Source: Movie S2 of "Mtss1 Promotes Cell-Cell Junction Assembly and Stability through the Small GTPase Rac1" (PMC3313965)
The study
The authors use Scc9 cells, a human head and neck squamous carcinoma line that grows as epithelial sheets, to test what the protein Mtss1 (also called Missing in Metastasis, MIM) does to cell-cell junctions and to cell movement. They compare Scc9 cells with Scc9 cells stably over-expressing Mtss1 fused to GFP (about 3-fold over endogenous Mtss1).

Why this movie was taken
It is a scratch wound assay of collective movement. Cells were grown to confluence, the sheet was scratched with a pipette tip, and the gap was filmed by time-lapse microscopy. Left panel: Scc9 cells. Right panel: Mtss1-GFP expressing Scc9 cells. The images are greyscale transmitted light (phase-contrast in appearance); no fluorescence is shown, so neither GFP nor any junction marker can be seen. The wound runs horizontally, with a cell sheet above and below. 67 frames; the caption says 24 hours, but the related figure legend says 20 hours, so the exact frame interval is unsure. No clock or scale bar is visible.

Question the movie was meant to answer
Does Mtss1-GFP expression change how a confluent Scc9 sheet behaves after a scratch wound, and if so, how?

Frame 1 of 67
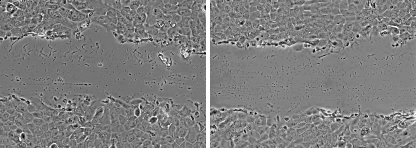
Two confluent sheets of Scc9 carcinoma cells have just lost a strip of neighbours, and the cells along each cut now face free substrate. In epithelia generally, cadherin junctions tied to the actin cortex couple cells mechanically. After wounding, cells at the margin extend Rac- and Arp2/3-driven lamellipodia, and the rows behind follow while junctions transmit the pull. Mtss1 has an I-BAR domain that binds and bends membrane and a WH2 motif that binds actin monomers, so extra Mtss1 could alter junctional actin, protrusion or both. The assay asks whether raising it about 3-fold changes how the sheet advances and holds together.

At this moment neither line has visibly begun to migrate. Behind the edges, cells in both panels are closely packed polygons with no obvious gaps. The margins are lined with dark, refractile clumps, probably damaged or rolled-up cells, and I see no clear broad lamellipodia. The streaks and specks in the gap are probably cell remnants and scratch marks left by the tip.

The Mtss1-GFP gap starts slightly wider, and the control's upper margin has a deep notch, so edge advance will be a fairer comparison than time to closure. Phase contrast cannot show junction composition or Mtss1 location.

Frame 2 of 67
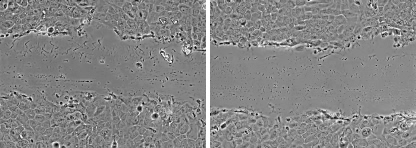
Neither sheet has measurably advanced yet. In both panels the margins keep their position relative to the debris stuck in the gap, so the slight upward displacement of the control field is stage drift, not migration. Most cells behind the edges still form a continuous layer.

The visible activity is local shape change at the control's lower margin. A raised, lens-shaped cell there has flattened and lost its contrast, which suggests it is re-adhering and spreading after the scratch, probably through new actin-driven protrusion and integrin contacts. Just behind it, two neighbouring elongated, refractile cells have both become round, one of them trailing a thin process, perhaps a retraction fibre. They could be entering mitosis or losing adhesion after damage, and one frame cannot decide. A round cell or fragment newly present in the gap probably settled from the medium, since no margin cell is seen crawling there.

The Mtss1-GFP margins look little changed, but one interval is too short to attribute that to Mtss1.

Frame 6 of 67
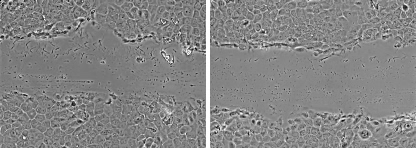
Both sheets are still mostly recovering from the scratch, with little net migration, but the control is already dividing at its edge. Behind the lower margin, each of the two dark, round cells becomes a pair of close, dark bodies, one cell about a frame before the other, and both pairs are flat again a frame later with no gap left behind. That settles the question I left open: these cells rounded for mitosis, divided and re-spread within about three frames, although they lie only a few cells from a fresh injury. The round cell at the upper margin has also gone; it probably re-spread or detached.

The control's upper-left margin has consolidated into a more continuous border running into the notch. Its pale rim lies slightly nearer the fixed debris, perhaps a first thin actin-driven lamella. The Mtss1-GFP lower margin has also lost some of its refractile clumps, suggesting that debris is clearing or cells are flattening there, but its front has barely moved.

Control cell outlines look sharper, although a focus change could contribute, so I would not infer stronger junctions. Both sheets remain cohesive, with no clear Mtss1 effect on advance yet.

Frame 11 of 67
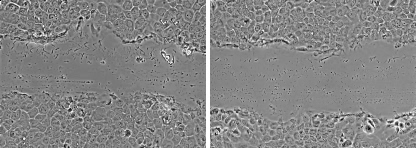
Both sheets have begun a slow, uneven advance while remaining cohesive. Relative to the fixed debris, part of the control's upper-left front has crept forward, and elongated cells now lie at the notch apex. In the Mtss1-GFP panel, the right part of the upper margin has also edged outward as a low-contrast front. These movements probably reflect early lamellipodial spreading, although actin is not visible; most margins have barely moved, so neither line clearly leads.

Cell turnover or division is more conspicuous than migration, and it occurs in both lines. Deep in the control's lower sheet, a cell rounded, briefly appeared as a close pair and then was no longer distinct, consistent with mitosis and re-spreading. Another has now rounded. In the Mtss1-GFP upper sheet, two cells rounded in turn, and the second became a clear pair that then began to flatten. Behind the lower margin, another cell rounded and then appeared as two adjacent bodies, probably a division. Nearby, a thin refractile cell appeared beside an already rounded cell and stayed there, so injury or partial detachment is equally possible. These few events show no Mtss1-dependent difference.

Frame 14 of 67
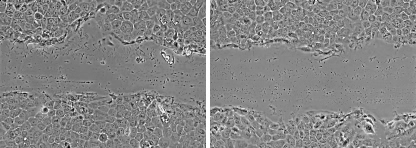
The control sheet is beginning to advance locally from its lower margin. On the right half of that front, a low-contrast, gently convex rim now bulges a short way past the old edge, measured against fixed debris in the gap. Outlines behind it remain joined, so the leading cells are probably spreading by actin-driven lamellae while still attached to followers. In the notch, an elongated control cell with few visible contacts stretched toward the gap, then shortened beside the right flank, probably protrusion followed by rear retraction.

The cell I noted rounding deep in the lower control sheet stayed round and dark, grew smaller, and has now turned into a hazy, bright smear. No daughters appear beside it, and its neighbours stay joined around it, so death or extrusion from the layer fits better than mitosis. Other control cells rounded nearby and beside the notch; division or injury could explain each.

Mtss1-GFP cells show little net advance. Refractile cells at the right of their lower margin flattened, suggesting re-spreading or debris loss. The control's small local lead is too limited to attribute to Mtss1.

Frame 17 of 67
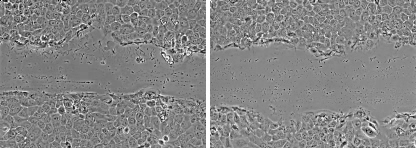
The control sheet is dividing while it slowly fills its margin. Behind its lower front, a round cell splits into two close bodies by the next frame, then both lose their round shape among joined neighbours. Deeper down, a cell newly rounded late in the interval is a pair by the end. Both fit mitotic rounding, cytokinesis and, in the first case, daughter re-spreading as cortical tension falls and adhesions re-form. The cell that turned hazy does neither: it is now a small, bright, round body sitting on the sheet, as expected if its neighbours squeezed it out as it died. Another round cell deep in this sheet also disappears, but I cannot resolve its daughters.

At the notch apex, the round cell flattens and low-contrast cell area occupies more of the recess, so spreading there is more likely than death. The convex part of the lower front moves only slightly beyond the debris.

The Mtss1-GFP upper margin bulges a little at the right but stays cohesive, and its lower front hardly moves. Its raised cell persists without dividing, which favours partial detachment. The control's lead remains too small to credit to Mtss1.

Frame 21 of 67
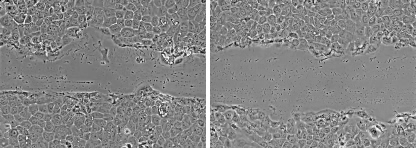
The control sheet is now losing strict cohesion at one point while it advances slowly elsewhere. At the mouth of the notch, a pale spread cell has narrowed into an elongated, waisted body lying alone in the gap, with no visible contact to either flank. Its front probably kept protruding while its last junctions gave way. The extra cell area I noted in the recess was therefore at least partly a detaching cell rather than lasting advance of the sheet.

Control cells beside the refractile clump on the upper margin are spreading a thin lamella around it, and the convex lower front nudges forward. Three control cells, two in the upper sheet and one just behind the lower front, round, become pairs and re-flatten, consistent with mitosis.

The Mtss1-GFP margins barely advance and shed no cell; cells at the right of the upper margin look a little flatter. Its raised cell has shrunk, consistent with injury or detachment. One escaping control cell cannot yet show that Mtss1 strengthens cohesion.

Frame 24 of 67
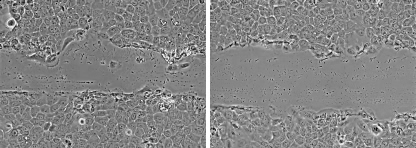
The control front is loosening as individual leading cells act on their own. The cell already alone in the gap crawls farther from the notch, changing from elongated to triangular and then compact, consistent with protrusion followed by rear retraction without neighbours' restraint. Below the refractile clump on the upper margin, two small cell bodies move out beyond the edge. They may be leaving, although a thin link to the sheet could remain. On the left lobe, a curved lamella creeps forward while a cell on the notch flank stretches along the edge, still attached. Advance is not one-way: the convex lower front has narrowed to a small peak, probably through partial lamellar retraction.

Deep in the lower control sheet, one cell rounds and then becomes a close pair, probably a division; another rounds and stays round. A rounded upper-left cell lies beside a pale area, so mitosis or loosened contacts are both possible.

The Mtss1-GFP sheet is also moving now, but as a continuous edge. One cell pokes out of the concave recess in its lower margin, its neighbours spread up around it and the recess fills, and the upper bulge edges out; the gap has lost roughly a tenth of its area and no cell is shed. The contrast between the lines is therefore in leadership and separation as well as speed, and stronger cohesion or weaker protrusion would both explain it.

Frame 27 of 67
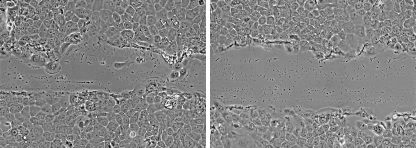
The control front is now advancing through a few strongly protruding leaders, some of them bringing followers along. At its lower margin, the peak I took for partial retraction re-expands into a broad, curved lamella, and a cell body moves up behind it, so that withdrawal was temporary. Below the refractile clump, the two small bodies move deeper into the gap, touching each other, and a third trails them toward the sheet. That favours a short attached chain over separate escape. The left lobe's leader also pushes outward behind a rounded lamella, with another cell close behind. The isolated cell crawls farther, trailing and then shortening a tail.

Control cells keep dividing. One deep in the lower sheet and one behind the lower front become pairs and re-flatten within a few frames. The round upper-left cell elongates into what looks like a pair, now favouring mitosis.

The Mtss1-GFP sheet stays cohesive and advances only by thin marginal rims and further filling of the lower recess; its gap still has almost nine-tenths of its starting area. No leader has emerged. Slow protrusion is now as conspicuous as cohesion, so the two explanations remain inseparable.

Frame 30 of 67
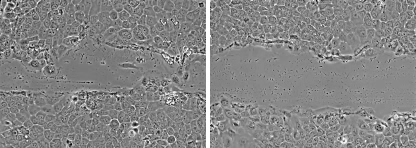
The control sheet is close to making its first bridge across the wound, at the point where leaders from both margins converge. The pair below the refractile clump elongates into a slender chain, while cells at the convex lower front spread and move toward it until their borders almost meet. I cannot resolve whether new junctions have formed. On the left lobe, the leader's body moves up into its lamella while the neighbouring lamella widens, and the cell on the notch flank broadens, so followers are filling space behind. The isolated cell stretches into a spindle and creeps along the gap, still alone.

Deep in the lower control sheet, one cell rounds and is a pair by the next frame, and two more round up, probably entering mitosis.

In the Mtss1-GFP sheet, a cell at the tip of the upper bulge flattens along the edge rather than into the gap, and a cell at the left of the lower margin nudges outward as marginal clumps clear. Behind that margin, a cell long contracted and dark has become a small, bright sphere, which fits death or extrusion better than mitosis. The margin is active, but little of this activity becomes advance, and no cell leaves. Retained coupling could explain this, but so could weaker protrusion.

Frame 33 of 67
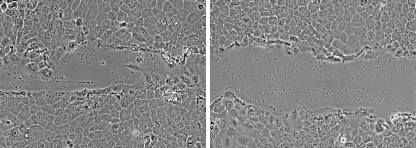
The control sheet now bridges the wound near its right end and touches the cell it shed. The pair below the refractile clump shortens and spreads among cells from the convex lower front, leaving a group with touching borders across the gap. The isolated spindle meets that front's expanding lamella, then stretches from it with a thin tail pointing back into the gap. New adhesions are likely within the bridge, but contact alone cannot show that the shed cell has rejoined the sheet. Just beside this bridge, a fresh lamella extends from the lower margin. On the left lobe, the leader moves outward with three or four attached followers.

The two rounded control cells deep in the lower sheet become pairs, then re-flatten, supporting mitosis; two cells in the upper sheet have now rounded in turn.

The Mtss1-GFP sheet makes its clearest advance yet: a leader at the left of its lower margin rises into a peak, its neighbours drawn up in an unbroken slope. Protrusion is therefore not abolished, and this coupled movement favours retained cohesion, although slower protrusion may still contribute.

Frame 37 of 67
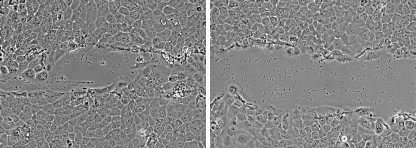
The cell the control shed touches the sheet but is only loosely held. It spreads, then sends a long process toward the refractile clump on the upper margin and ends as a spindle between the two sheets, so contact with the lower front did not stop its independent protrusion. A second cell from the bridge elongates after it, then broadens beside it, while cell bodies move up into the lamella next to the bridge. Lamellae probably claim substrate first, with bodies and neighbours following. The left lobe rearranges but gains little ground.

Control proliferation continues: two cells in the upper sheet and one deep in the lower sheet become pairs, then re-flatten within about one frame, consistent with division.

In the Mtss1-GFP sheet, the leader's body moves farther into the gap behind a curved lamella, its flanks still joined to the sheet. Marginal clumps on the upper bulge break up as cells flatten there. No cell detaches, which supports retained coupling, but the gap remains wide, so slower protrusion or weaker traction could still contribute.

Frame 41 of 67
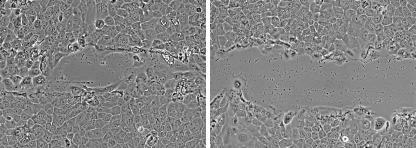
The control wound is closing from both ends, leaving an increasingly enclosed pocket. Beneath the left lobe, a broad lamella spreads across the narrow strip to the lower margin, while the cell bodies behind it line up in a close row and hardly advance. By the end its free edge can no longer be followed and a cell body lies near the lower margin, so the sheets have probably met there. At the other end, the spindle lengthens, then loses its separate outline as neighbouring cells fill in and a thin lamella spreads from the upper margin. This favours re-incorporation, though junctions cannot be confirmed. One upper-sheet control cell rounds, appears as two dark bodies and re-flattens, consistent with mitosis; another has just rounded.

The Mtss1-GFP leader creeps farther out, but its body becomes compact and its link to followers narrows to a stalk. It remains attached, yet its coupling looks less secure than in the unbroken slope I described. Elsewhere on the lower margin one cell contracts and becomes refractile, possibly entering mitosis or loosening, while the large raised cell present there since the start is still rounded and undivided. The main gap barely narrows, so weaker protrusion remains a possible explanation.

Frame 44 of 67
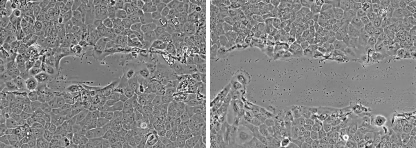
The Mtss1-GFP leader is drawing followers after it rather than breaking away. A second cell body moves up directly behind it, the narrow link fills with cells, and the flank cells lengthen toward the tip. This weakens my concern that its coupling was failing: the stalk was a temporary stretch. The leader keeps a broad, fan-shaped lamella, probably actin-driven, while junctions probably carry its pull backward. The opposite margin moves too: cells left of its centre spread out past the old marginal clump, and toward the right a second leader pushes out a small fan, still joined to its neighbours. Net advance stays small, with about seven-tenths of the original gap open, so reduced protrusion or traction is not excluded.

The contracted Mtss1-GFP lower-margin cell rounds fully, becomes a pair and re-flattens, supporting division, while the raised cell stays round. A cell deeper in that sheet has also rounded. The Mtss1-GFP cells are therefore still cycling.

The control pocket keeps shrinking as lamellae creep in from both ends. Its left border is now a smooth concave arc, which could reflect spreading or a tensioned actin cable. The rounded upper-sheet control cell narrows, then re-flattens, consistent with mitosis, though I cannot resolve its daughters.

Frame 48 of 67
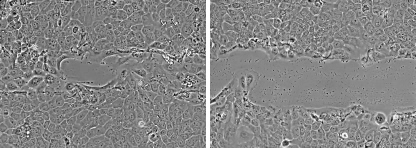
The control pocket loses more than a quarter of its remaining area as its lamellar borders creep inward. On the bridge side, two cell bodies follow into ground that lamellae already cover, and the concave left border creeps in while keeping its shape. Behind that border, the large raised cells in the meeting zone flatten and pack more closely beside each other. This supports the lamella-first sequence. The pocket's lower border is also smooth, concave and sharp, yet it stays where it was; a contracting actin cable should draw such an edge in, so nothing here favours one.

An upper-sheet control cell rounds for about two frames, becomes smaller and darker, then re-flattens, consistent with mitosis; I cannot resolve its daughters.

In the Mtss1-GFP sheet, the follower draws alongside the leader, so two adjacent bodies now share the lamella. Both remain joined to the sheet, yet the tip gains almost no ground: cohesion is retained, but the pull is not translating into advance. The raised lower-margin cell has now stayed round and undivided since the movie began, far longer than the two or three frames other mitoses take here. Arrest in mitosis or loosened adhesion would fit better than an ordinary division.

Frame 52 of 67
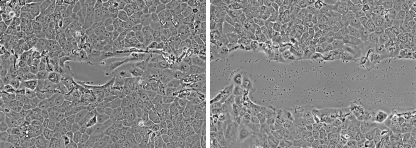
The control sheet keeps sealing its pocket by spreading from some borders and not others. The once crisp arc on the left creeps inward and loses contrast, its lower part most, as if the thick edge is thinning into a flat lamella. A raised cell at the lower left corner flattens into its neighbours, while on the bridge side a slender cell stretches its tip into the remaining space. The lower border keeps a sharp, smooth curve but hardly moves. The border that looks most like a tensioned cable is thus the one that advances least, which favours crawling.

In the upper control sheet, a compact, dark cell shrinks and is replaced by bright, granular material while its neighbours stay joined. That fits death or extrusion better than division. Deep in the lower sheet another cell has just contracted, cause unclear.

In the Mtss1-GFP sheet, the two lead cells become compact, lose part of their fan, shift sideways and slip back slightly while staying attached. Retained cohesion with unsustained protrusion fits best. The raised lower-margin cell turns slightly angular without dividing. The deeper round cell, rounded for about eight frames, shows two dark bodies within one bright rim and then flattens, so it probably divided.

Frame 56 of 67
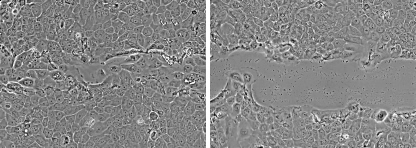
The control sheet has almost sealed its pocket, turning the last open ground into flattened, bordered cells; more than half of what was open four frames ago is now covered. On the bridge side the slender cell loses its spindle shape and broadens within about two frames. A neighbouring cell body then moves steadily toward the pocket, speeding up late, while polygonal outlines appear behind it. This again fits lamellae first, bodies second, with new contacts probably forming. The left border fades into low-contrast cell area, while the lower arc shortens but stays crisp and almost still, so cells are crawling in across from the other sides.

The contracted cell deep in the lower control sheet narrows and turns into bright granular material, with its neighbours' outlines still continuous around it. Death or extrusion fits, not division. Another cell there has just rounded, probably entering mitosis.

In the Mtss1-GFP sheet, the two lead cells re-flatten side by side and regain the little ground they had lost, and concave flanks of joined cells still tether them. On the opposite margin the second leader's body follows its small fan outward, also tethered. The raised lower-margin cell is round again. Cohesion persists with weak net advance; this assay cannot say which causes which.

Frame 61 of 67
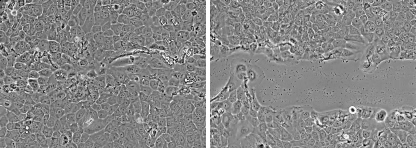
The control sheet has now sealed its pocket and become continuous across the wound. The pocket shrinks to a small oval opening about one cell wide and is gone a frame later, with joined cell outlines over the site. Most of this closure was crawling from three sides toward a nearly static lower border; the last small opening vanishes too fast to tell spreading from a brief contractile pinch. The rounded cell deep in the lower control sheet becomes a pair and re-flattens, supporting division.

The Mtss1-GFP sheet stays wide open. At its lower margin, a cell extends a fan-shaped lamella, partly withdraws it, then abruptly collapses into a dark spindle and a small, bright sphere. Cells in these sheets round up in this way before dividing, so mitosis is at least as likely as detachment or death. Neighbours keep the edge unbroken and one flattens beside it, but the protrusion's ground is lost. An upper-sheet cell also rounds and seems to become a pair.

The two leaders creep outward, but their link narrows again to a thin stalk, so the tether is under renewed strain yet unbroken. The second leader on the opposite margin also keeps its fan and its tether. Protrusion persists; converting it into sustained sheet advance is what fails.

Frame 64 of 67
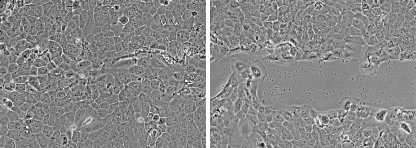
The small, bright sphere at the Mtss1-GFP lower margin was a cell in mitosis. Within one frame it becomes two compact bodies, and by the next these flatten side by side. One daughter then spreads a fan-shaped lamella into the gap, so the lost protrusion is being rebuilt. Probably the cell withdrew its lamella to round up, and integrin adhesion and actin-driven spreading resumed after cytokinesis.

The two Mtss1-GFP leaders are joined by a third body within their shared lamella, which fans sideways along the gap. The thin stalk still holds as the tip creeps toward the opposite margin, so follower recruitment continues with slow advance. The long-rounded lower-margin cell turns angular again, undivided, and a cell deeper in that sheet contracts into a wedge, cause unclear.

The control stays sealed and keeps turning over: an upper-sheet cell rounds, probably for mitosis, while a contracted lower-sheet cell becomes bright and granular, fitting death or extrusion. Proliferation in both lines makes a cell-cycle block an unlikely explanation for the open Mtss1-GFP wound.

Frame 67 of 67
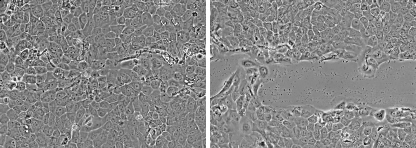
The experiment ends with the control sheet repaired and turning over its cells, while about half of the original Mtss1-GFP wound is still open. The rounded upper-sheet control cell becomes irregular and re-flattens, consistent with mitosis. Along the healed seam, another abruptly rounds, then shrinks into two small, refractile bodies; death or division is possible, but neighbouring outlines stay continuous.

The Mtss1-GFP leaders shift sideways and toward the upper margin, where one body now lies along the edge; first contact is likely, though junctions cannot be confirmed. Followers fill the narrow stalk, so the tether still holds. The second leader, on the upper margin, has gained only about one cell diameter since it appeared and is also still joined. At the lower margin, the daughter's fan shrinks as its body flattens along the edge, so the regained protrusion brings little advance. The contracted wedge cell re-flattens, and division there is unresolved.

Mtss1-GFP expression therefore accompanies a cohesive, dividing, protrusive sheet that closes poorly. Strengthened junctional actin could restrain its leaders, but altered protrusion or traction remains possible; this single pair of wounds cannot separate them.

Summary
Scc9 sheets repair a scratch by extending lamellae over bare substrate, moving cell bodies into that ground and re-forming contacts. Actin and cadherins, the presumed motor and coupling, are invisible here. Times assume 67 frames spanning 20–24 h.

Both sheets recovered for the first 3–4 h (to frame 11) with little advance, although cells were already dividing. By about 6–7 h (frame 21), control leaders protruded and one cell broke away. At about 10–12 h (frame 33), control cells from both margins bridged the wound. By 12–15 h (frame 41) the margins had probably also met at the left, and the enclosed pocket sealed by about 18–21 h (frame 59).

The Mtss1-GFP sheet advanced more slowly. From about 8–11 h (frames 28–30) it sent out one sustained multicellular projection, which recruited followers and probably touched the opposite margin at the end. A smaller leader left the upper margin from about 12–15 h (frame 42) and gained about one cell diameter. Elsewhere its fronts crept forward, leaving about half of the original gap open. Cells divided, and a few died or were extruded, in both sheets.

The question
Yes: Mtss1-GFP expression accompanies much slower wound closure, with the sheet staying cohesive. For this pair of wounds the change is clear; how it arises is answered only partly. Frames 1, 33, 48 and 67 show the control bridging and sealing while the Mtss1-GFP gap persists. That gap began about 15% wider, but its fronts also advanced less, so starting width cannot explain the difference. The control shed a cell (frames 21–30); I saw no Mtss1-GFP cell leave, and its leaders stayed tethered (frames 37–67).

Two companion movies favour junctional restraint. After overnight calcium depletion, which weakens cadherin contacts, the Mtss1-GFP wound closes by about 7 h, so these cells can protrude and crawl. Its start there is still slower than the control's, and the medium also differs. Under HGF, the Mtss1-GFP colony stays together while control colonies shed cells. In nasopharyngeal carcinoma cells, MTSS1 expression likewise slows wound closure and builds E-cadherin junctions, but it also reduces lamellipodia (PMC10618355), so weaker protrusion remains possible. Replicate wounds, junction imaging and knockdown are missing here.

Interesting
1. The Mtss1-GFP projection's stalk narrowed and refilled with followers (frames 41–67). Junctions may transmit pull well yet limit leader advance. I am confident of the tether, unsure of the cause. Traction-force and E-cadherin imaging, and laser cutting of the stalk, would test this. So would the membrane-binding (K4D) I-BAR mutant in this assay; in nasopharyngeal cells that mutant did not slow closure (PMC10618355).

2. A Mtss1-GFP margin cell withdrew its lamella, divided, and one daughter protruded again (frames 57–64), before that fan shrank. Division may cost the front ground temporarily. The sequence is clear, but it is one event. Tracking margin mitoses, with and without a cell-cycle block, would show whether they slow closure in either line.

3. The control pocket's lower border was smooth, concave and sharp, yet it hardly moved (frames 44–56) while cells crawled in from the other sides. In MDCK gaps, purse-string contraction dominates at concave edges, which move fastest (PMC4510701); here the cable-like edge was the slowest. Crawling probably did most of the closing. My confidence is moderate, because phase contrast cannot show a cable and the last opening (frame 58) vanished within a frame. LifeAct and myosin imaging, with Arp2/3 or myosin II inhibition, would separate the two.

